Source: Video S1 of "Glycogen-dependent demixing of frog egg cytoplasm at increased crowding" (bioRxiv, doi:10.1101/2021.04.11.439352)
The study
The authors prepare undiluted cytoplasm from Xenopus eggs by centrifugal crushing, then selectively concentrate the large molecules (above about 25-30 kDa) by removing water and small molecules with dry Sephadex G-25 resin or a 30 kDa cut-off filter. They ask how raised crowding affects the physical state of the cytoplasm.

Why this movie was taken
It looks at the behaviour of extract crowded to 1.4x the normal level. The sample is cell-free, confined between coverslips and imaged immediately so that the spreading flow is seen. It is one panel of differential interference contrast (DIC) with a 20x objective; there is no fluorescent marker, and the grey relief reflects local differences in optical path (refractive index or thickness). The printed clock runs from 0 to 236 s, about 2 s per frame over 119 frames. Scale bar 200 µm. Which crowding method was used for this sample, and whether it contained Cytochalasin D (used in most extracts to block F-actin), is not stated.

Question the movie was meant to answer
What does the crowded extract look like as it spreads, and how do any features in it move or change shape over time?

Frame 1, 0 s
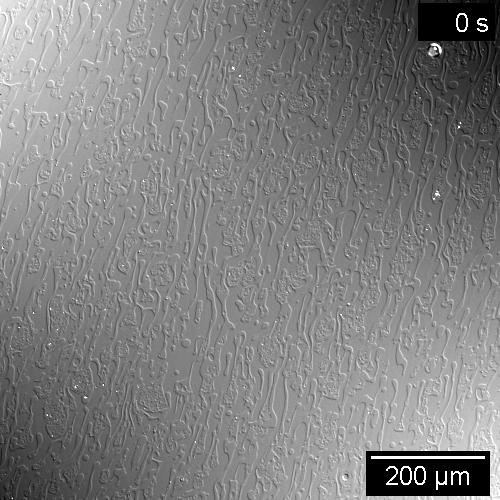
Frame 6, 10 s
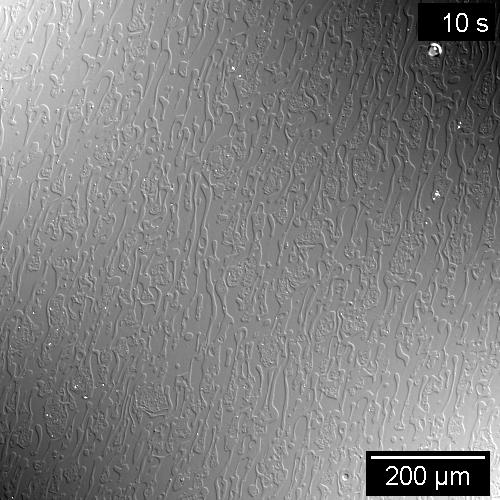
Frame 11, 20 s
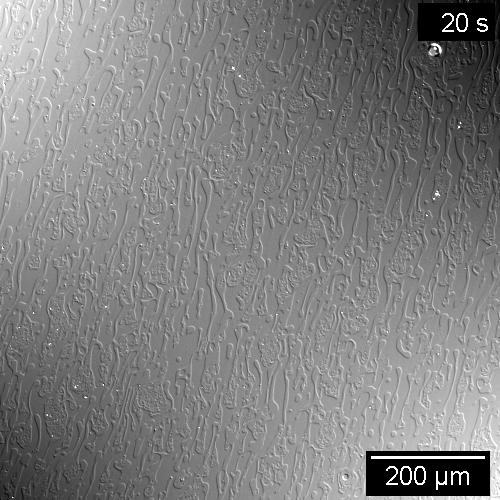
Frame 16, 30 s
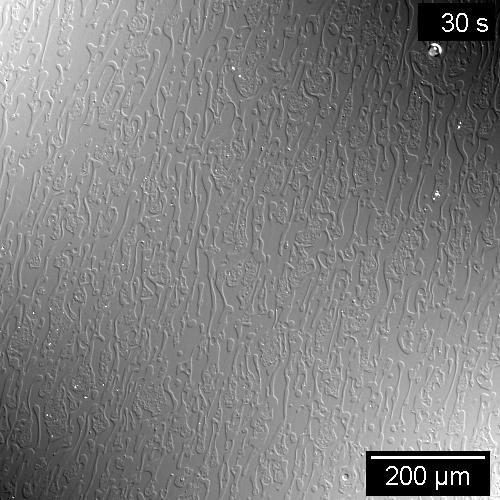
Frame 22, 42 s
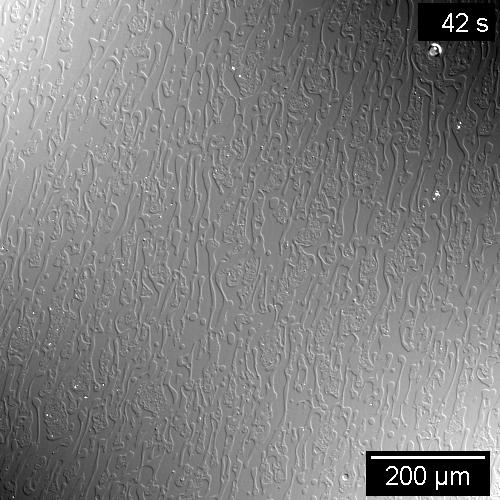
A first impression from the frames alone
Cytoplasm at 1.4x crowding exists as two sharply bounded liquid phases that split, fuse and round. Seen: sharply outlined domains tens of micrometres in size are present from the first frame. Threads part (about 34, 73, 105 and 130 s), domains fuse (about 122, 150-156, 192 and 196 s) and short free bodies become round. Rounding continues at 206-236 s, when flow is below about 0.1 µm/s. Established: relaxation to round shapes and fusion are expected of immiscible viscous liquids with interfacial tension, and crowding strengthens depletion attraction. Inference: much of this concentrated whole cytoplasm has demixed as a bulk material, which differs from forming small condensates in a uniform background. Demixing itself was not seen and no 1x control is shown, so crowding as the cause is not proven by this movie.

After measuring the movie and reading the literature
Crowded frog egg cytoplasm separates into two liquids
When frog egg cytoplasm is concentrated about 1.4-fold it is split into two liquids that stretch, break, fuse and, in some bodies, round up like oil in water, which is exactly what the source paper reports in its title, Figure 1D and the legend of this movie.

Two tests come first because this movie cannot make them: it has no uncrowded control and no marker, so it cannot show that crowding is the cause or which phase is which. Both answers come from the paper.

What is seen: Xenopus egg cytoplasm concentrated 1.4-fold shows sharply outlined domains from the first frame to 236 s. Debris stays fixed, contrast is steady, sharpness drops only slightly late, and no frames repeat.

The domains behave as liquids in the cases I could follow: one fusion and two partings. A small disc and a teardrop-shaped body are separate until frame 98, joined by a neck at 196-198 s, and share one outline by 200-202 s. A club-shaped body parts at about 126-138 s and is nearly a disc at 236 s. A long thread parts at 126-142 s and its stub draws back. Net flow falls from 0.36 to about 0.01 µm/s, by a method that recovers a known shift, so flow does not impose the late rounding.

What counts against a simple picture: of five smooth bodies followed, two became nearly round, one kept a tip and two did not round. Granular clumps stay irregular, two further crops gave no clean events, and field-wide elongation falls only from 0.52 to 0.48. Two of the reader's times (about 130 and 196 s) were matched; six were not.

The interpretation is supported, mainly by the paper. Its title, abstract and Results report two liquid phases at 1.4x with splitting, fusion and rounding, and the legend of this movie says so directly. Figure 1D shows these events at higher magnification; Figure 1B,C shows domains at 1.4x but not 1.1x or 1.2x. Uncrowded extract has none by electron microscopy. Glycogen is 250 against 20 mg/mL, and digesting it dissolves the domains while the control stays demixed. Probes and proteins partition between the phases, with broadly similar trends for resin and filter, although ribosome partitioning is weaker with the filter. Depletion attraction remains untested, and I saw no dilution or bleaching test.

The nearest paper is the source itself. Of the later papers opened, an E. coli glycogen study describes the result and two on concentrated Xenopus extract cite it. Nothing in the claim is left as new. Uneven relaxation might come from organelles jamming interfaces, but sticking to glass would look the same. The finding is real and already the paper's headline, so it scores low.

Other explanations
1) Overlapping boundaries at different depths look like fusion: about 2%. Against: in the one fusion followed, two outlines become one, the neck widens and the body shortens; Fig 1D shows the same at higher magnification. No z-stack exists.
2) Aggregated or gelled material torn by flow: about 2% as the main explanation; it may well describe the granular clumps. For: clumps stay irregular and 2 of 5 bodies did not round. Against: smooth bodies round at low flow, and the phases partition soluble probes and glycogen.
3) Drift, focus or processing artefact: under 1%. Debris stays fixed, contrast is steady, the late sharpness loss is slight.
4) Domains are a feature of any extract or of the coverslip preparation: under 1%. Against: none at 1.1x or 1.2x, none in uncrowded extract by EM, and phases form in the tube.

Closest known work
Nearest: the source preprint 10.1101/2021.04.11.439352, opened: same sample, movie, observation and interpretation. Nothing in the claim is left as new.
PMC12706056 (EMBO J 2025), passages opened: glycogen phase-separates into liquid droplets under E. coli-like conditions and cites the preprint for demixing at >=1.4x; differs in organism and in being about polar condensates in living cells.
PMC11237086 (Nat Commun 2024), passages opened: concentrates Xenopus extract to about 2x and cites the preprint; no demixing in the passages returned.
PMC10923802 (Nat Commun 2024), passages opened: translation and degradation in Xenopus extract of varied concentration; cites the preprint; no demixing in the passages returned.
PMC8268629, not opened: modelling of crowding and phase separation, general background.

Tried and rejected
Threshold segmentation of the fusing body gave broken masks; its areas and aspect ratios were discarded. Phase correlation on three of four debris windows locked onto moving domains and was discarded. Block correlation underestimates flow because pinned features dominate; optical flow was used and checked with a known shift and a no-motion pair. An automatic change detector mostly picked flow-driven motion, so events were counted by eye. Two upper-field crops searched for the reader's events gave no clean fusion or rounding.

